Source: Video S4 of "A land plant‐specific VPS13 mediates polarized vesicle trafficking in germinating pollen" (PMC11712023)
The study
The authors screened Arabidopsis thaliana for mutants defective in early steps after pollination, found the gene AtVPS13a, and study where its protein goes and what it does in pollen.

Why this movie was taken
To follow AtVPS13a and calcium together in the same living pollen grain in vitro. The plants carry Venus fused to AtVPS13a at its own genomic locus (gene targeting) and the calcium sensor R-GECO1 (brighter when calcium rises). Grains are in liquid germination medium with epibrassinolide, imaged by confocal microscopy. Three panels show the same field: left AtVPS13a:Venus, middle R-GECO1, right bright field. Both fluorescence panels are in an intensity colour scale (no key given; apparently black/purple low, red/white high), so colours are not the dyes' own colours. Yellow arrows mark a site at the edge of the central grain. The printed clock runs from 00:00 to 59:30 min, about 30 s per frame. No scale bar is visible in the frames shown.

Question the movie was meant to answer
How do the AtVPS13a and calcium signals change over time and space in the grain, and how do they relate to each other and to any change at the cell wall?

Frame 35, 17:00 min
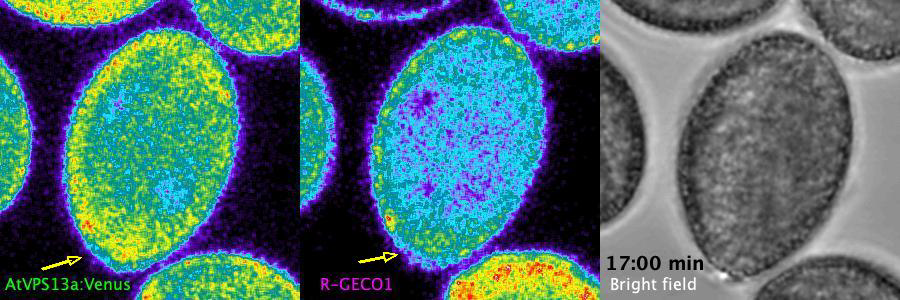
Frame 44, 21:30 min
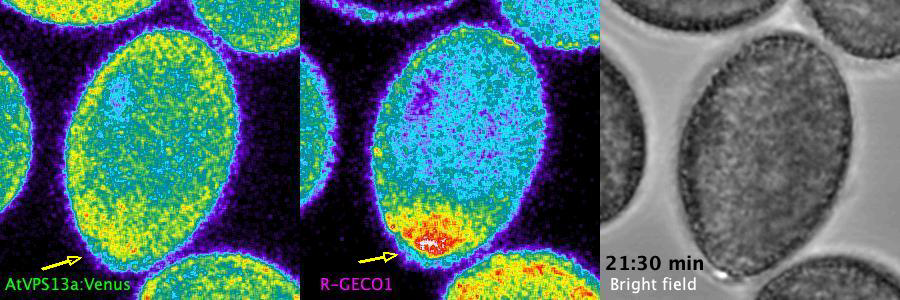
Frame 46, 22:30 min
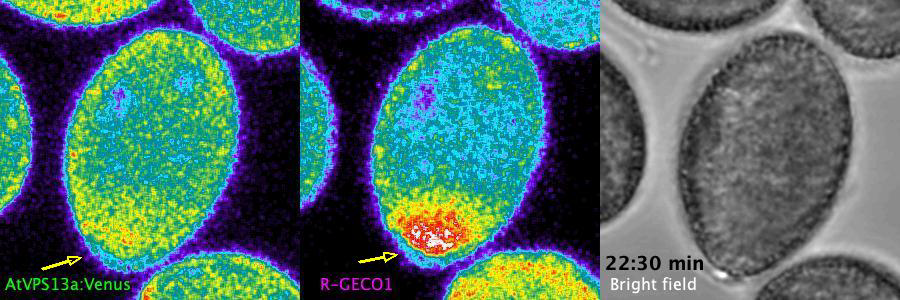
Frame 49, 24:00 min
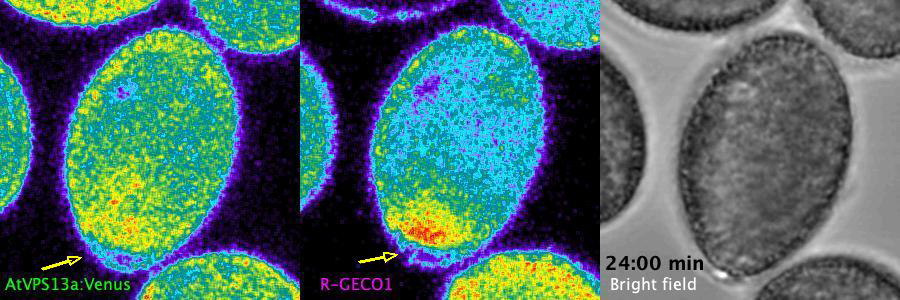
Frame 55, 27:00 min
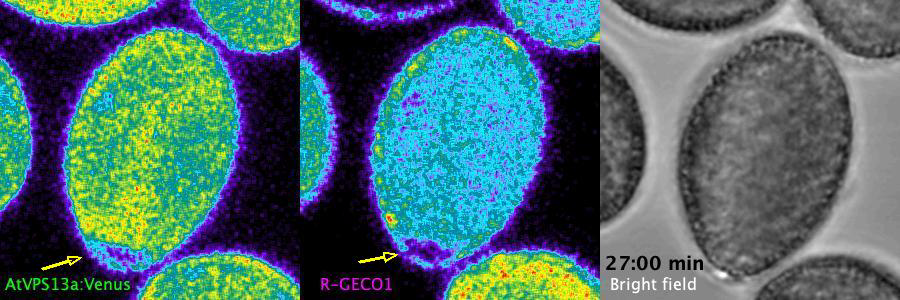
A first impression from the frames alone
The cap opens abruptly in about 3 minutes during the second calcium surge, while the grain outline stays fixed. Frames: up to 22:30 both reporters reach almost to the polar edge. By 23:30-24:00 a sharply bounded dim lens lies there in both channels, and it deepens to nearly a tenth of the grain length by about 26:00 while the bright-field outline does not visibly advance. Knowledge: wall material can accumulate at the germination site before a tube emerges, but that is usually pictured as gradual. Inference: this is either a burst of mass secretion into a periplasmic space or a fast local retreat of the protoplast (contraction or water loss) that is filled later. A space opening inward without swelling means the protoplast must give up volume or change shape against turgor. The surge precedes the retreat by 1-2 min, so calcium-triggered secretion or contraction is plausible.

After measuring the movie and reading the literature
Gap at pollen wall opens within three minutes
In one pollen grain, the living contents pulled back from the wall at the future germination site within about three minutes of a calcium surge while the grain's outline stayed put; this happened once, and smaller back-and-forth shifts followed.

Before a pollen tube emerges, the grain deposits wall material at the chosen pole. Does the dim cap here open abruptly with a calcium surge, and why? The tests that would settle the cause (wall dye, membrane marker, z-stack, osmotic or secretion-block experiments) do not exist in this data.

The opening is real: one event in one grain. The cytoplasmic front retreats 15 px in Venus and 14 px in R-GECO1, with 10-90% times of 22.0-24.75 and 22.5-24.9 min. Brightness-independent edges give 15.4-16.3 px. Dim area grows from about 220 to 1180 px2. Calcium reaches half its rise at 21.5 min, about two minutes before the midpoint. The outline stays within about 2 px, and flanks and far pole move about 1 px in Venus. Drift, focus and blooming do not explain it. A thin dim band was there before, so this is sharp thickening of an existing cap.

A wider claim failed. I first read the front as moving inward with each calcium surge. Counted surge by surge, clear retreat accompanies 3 of 6, a small one 1, and essentially none 2; the strongest surge, at the start, gave none. The front does shift outward 1-3 px in 4 of 4 later gaps. Its later speed correlates with calcium in Venus (r 0.67-0.71, null maximum about 0.4), but with low R-GECO1 thresholds it only matches the null maximum, and before the opening the correlation is negative. Calcium is therefore not sufficient, and whether it is necessary is untested.

Secretion of wall material remains the likeliest cause: one pole, lasting net gain, known plaque chemistry. Partial return suggests a contribution from swelling, compression or contraction. Assuming a 25-um grain, the cap is about 38 um3, near 1% of its volume; vesicle contents alone would need about 14,000 vesicles per minute (inference).

The source paper already describes a 'spatial buildup between the outer pollen wall and the cytoplasm' coinciding with calcium and AtVPS13a waves in this video, titled as wall deposition. Figures 4, 6, 7 and S10 do not measure the cap. Related papers show stained plaques, vesicle peaks before germination and wall thickening in arrested lily tubes. Videos S1 and S3 show no resolvable cap, 0 of 2, at coarser sampling.

Verdict: a genuine, well-timed event, its core already reported. What is added is the roughly three-minute timing with a fixed outline, in a single case.

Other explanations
1. Local protoplast contraction or water loss, space filled later: about 22% as the main cause. For: fast onset and outward return in 4 of 4 gaps after the opening. Against: net gain is kept; no similar retreat at the flanks or far pole. Untested.
2. Cytoplasm still fills the cap but excludes both reporters: about 8%. For: no membrane marker. Against: sharp boundary, and R-GECO1, expected to be cytosolic, should enter a vesicle-rich zone.
3. Focus change or tilt: about 3%. Against: steady bright field, outline and neighbours from 22 to 27 min. No z-stack, so not fully excluded; the later 1-3 px shifts are more exposed to this than the 15 px opening.
4. Display or blooming: about 2% for the opening. The edge moves inward as calcium brightens, opposite to blooming, and Venus and low fixed thresholds agree. For the later small shifts it matters more: the R-GECO1 correlation drops to the null level when brightness-independent thresholds are used.

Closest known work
Nearest: PMC11712023 (source; opened by passages and figures). Same movie, same gap, same link to calcium waves, same secretion reading. Left as new: the roughly 3-min timing, the fixed-outline measurement, and the surge-by-surge count.
PMC5225640 (SEC3A; opened by passages): callose, cellulose and pectin at the Arabidopsis germination plaque, completed within 1 h of hydration. Stained end points, no calcium or minute-scale movement.
PMC4404733 (opened by passages): ARO1-GFP vesicle peaks 3-20 min before germination suggest pulsed targeted secretion. No gap.
PMC5371762 (lily tubes; opened by passages): tip wall thickens when growth is stopped; calcium follows secretion. A tube, not a grain, with a different order of events.
Search results only, not opened: PMC7859277, PMC5293803. Hoedemaekers 2015 is known here only through citations.

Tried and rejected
Withdrawn: the earlier claim that each calcium surge moves the front inward; the per-surge count does not support it. A high fixed Venus threshold (0.45) jumped falsely at 8.5 and 35.5 min, and the lag correlations built on it are dropped. A radial scan from near the centre failed on dim vacuole-like patches. Fronts on rays at 105-115 degrees hit the search-window limit. R-GECO1 maximum-slope fits had outliers. Drift, focus, bleaching and blooming were examined and rejected as causes of the opening; focus and edge-brightness effects are not excluded for the later 1-3 px shifts.

